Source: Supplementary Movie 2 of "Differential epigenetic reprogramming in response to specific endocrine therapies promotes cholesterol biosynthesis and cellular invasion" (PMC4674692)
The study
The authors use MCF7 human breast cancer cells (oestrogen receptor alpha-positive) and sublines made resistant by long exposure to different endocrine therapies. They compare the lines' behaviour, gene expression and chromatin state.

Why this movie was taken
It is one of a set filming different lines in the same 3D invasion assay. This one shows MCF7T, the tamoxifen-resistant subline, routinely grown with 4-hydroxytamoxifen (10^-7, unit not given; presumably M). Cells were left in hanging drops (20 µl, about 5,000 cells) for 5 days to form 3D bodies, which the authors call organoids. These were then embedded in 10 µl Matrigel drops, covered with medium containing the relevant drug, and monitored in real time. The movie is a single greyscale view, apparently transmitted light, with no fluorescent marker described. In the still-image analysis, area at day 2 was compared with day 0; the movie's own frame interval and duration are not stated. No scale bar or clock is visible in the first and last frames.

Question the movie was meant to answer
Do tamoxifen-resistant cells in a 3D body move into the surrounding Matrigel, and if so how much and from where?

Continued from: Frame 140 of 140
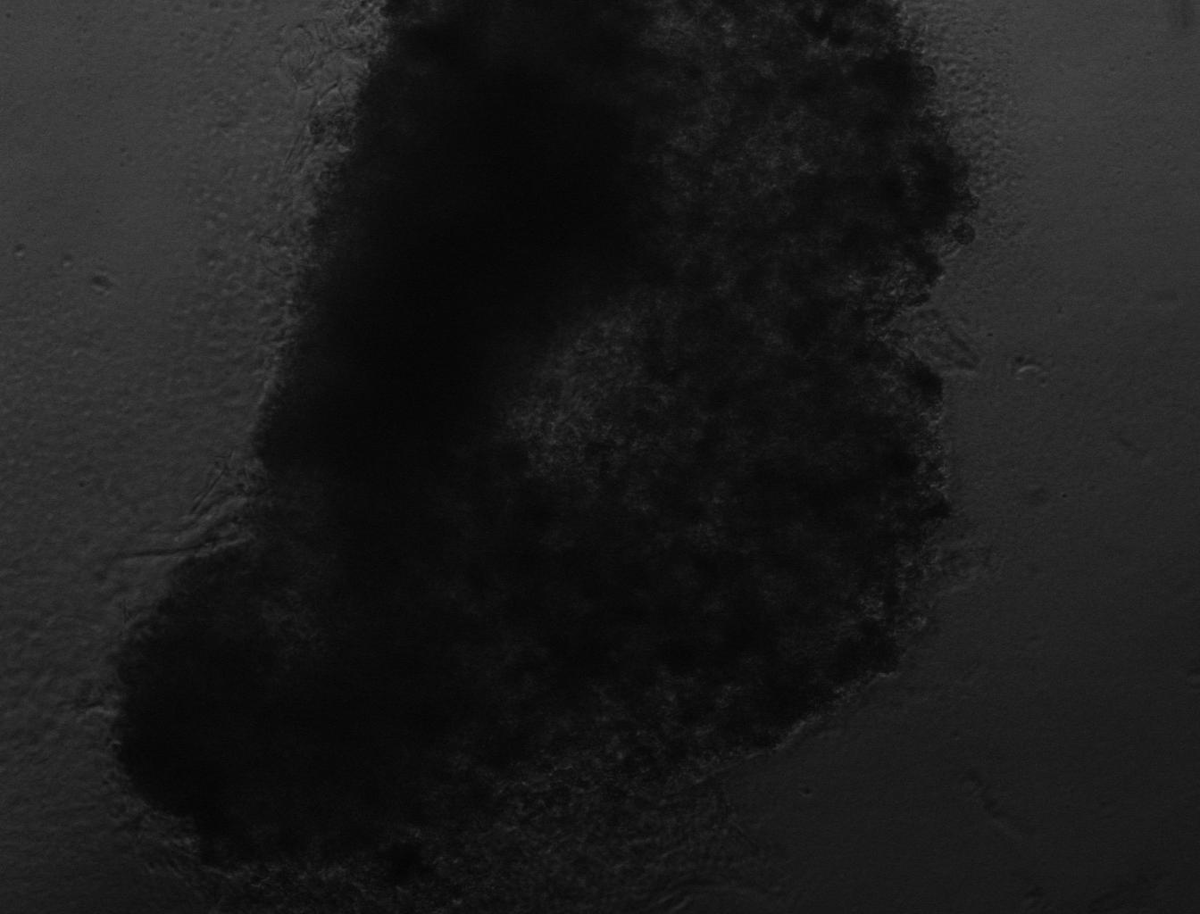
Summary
Tamoxifen-resistant MCF7 cells behave here as one adhesive tissue whose shape reflects cell-cell adhesion, relaxation after embedding and a gel that contracts around it. In frames 1-5 the lower lobe swings outward as a connected piece, deepening a fold, in steps that shrink from frame to frame; by frame 17 it has nearly stalled. From frame 17 to 61 both sides draw inward, and the span from lobe tip to far flank falls by roughly 8%. Gel specks on the two sides converge by about the same fraction. From 61 to 140 the gel contracts by a further 7% or so while the tissue narrows by only 2-3%, so matrix closes in on the rim.

Tissue and gel also shift together after frame 79, partly up and down, which is stage or sample movement. Loose filaments are present from frame 2, recur throughout, and swarm at frames 90-92 and 114-116. The frame interval is unknown, so rates in hours cannot be given.

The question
The movie answers partly: visible cells did not clearly invade. The margin in frames 1, 17, 61 and 140 shows no multicellular strands, elongated leader cells or escaping cells. The lobe's early advance is tissue bending, not invasion. Narrowing of the outline is weak evidence against invasion, because the gel shrinks as well. In the same assay the oestrogen-deprived line pushes out a broad, ragged-edged sheet from about frame 50 that overruns the field, whereas parental MCF7 bodies fuse into one smooth, rounded mass. The resistant body here does neither. In Transwell assays, by contrast, another tamoxifen-resistant MCF7 line gained invasive capacity and lost E-cadherin from cell contacts [PMC4095694].

The tufts on the dense-lobe flank (from frame 26) arrive as detached rods, and the lower fringe builds up after the second swarm, so both are probably lodged filaments. The fringe could still hide local outgrowth. Part of the body lies outside the field, focus jumps at frames 24 and 49, and one plane is shown.

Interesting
First, the gel contracts nearly evenly, by about a fifth in length between frames 3 and 140, and movement does not fade away from the rim. I am confident the gel contracts but not that cells cause it: bulk shrinkage or settling fits at least as well as rim traction. Embedded beads, cell-free gels and blebbistatin or integrin blockade would separate these.

Second, the tissue becomes more opaque. Relative to the gel beside it, light through the dense lobe falls from about 0.35 to 0.18 and through thinner tissue from about 0.66 to 0.39, mostly after frame 52, and brief lamp flickers do not change these ratios. Thickening, growth in depth or dying cells could do this. Confocal or light-sheet volumes with nuclear and death labels would tell; E-cadherin blockade or laser cuts would test tension in the early fold.

Third, the filaments arrive already formed and rearrange while the rim holds still. I am fairly sure most are not cell outgrowths, but unsure whether they are fibres, debris or microbes. Thin filaments also appear in the fulvestrant-line movie (presumed from its MCF7F label), so they are not special to this line. Microbes could alter the tissue's behaviour. Calcofluor or DNA staining, culture or 16S/ITS sequencing, and a membrane label for tumour cells would identify them.

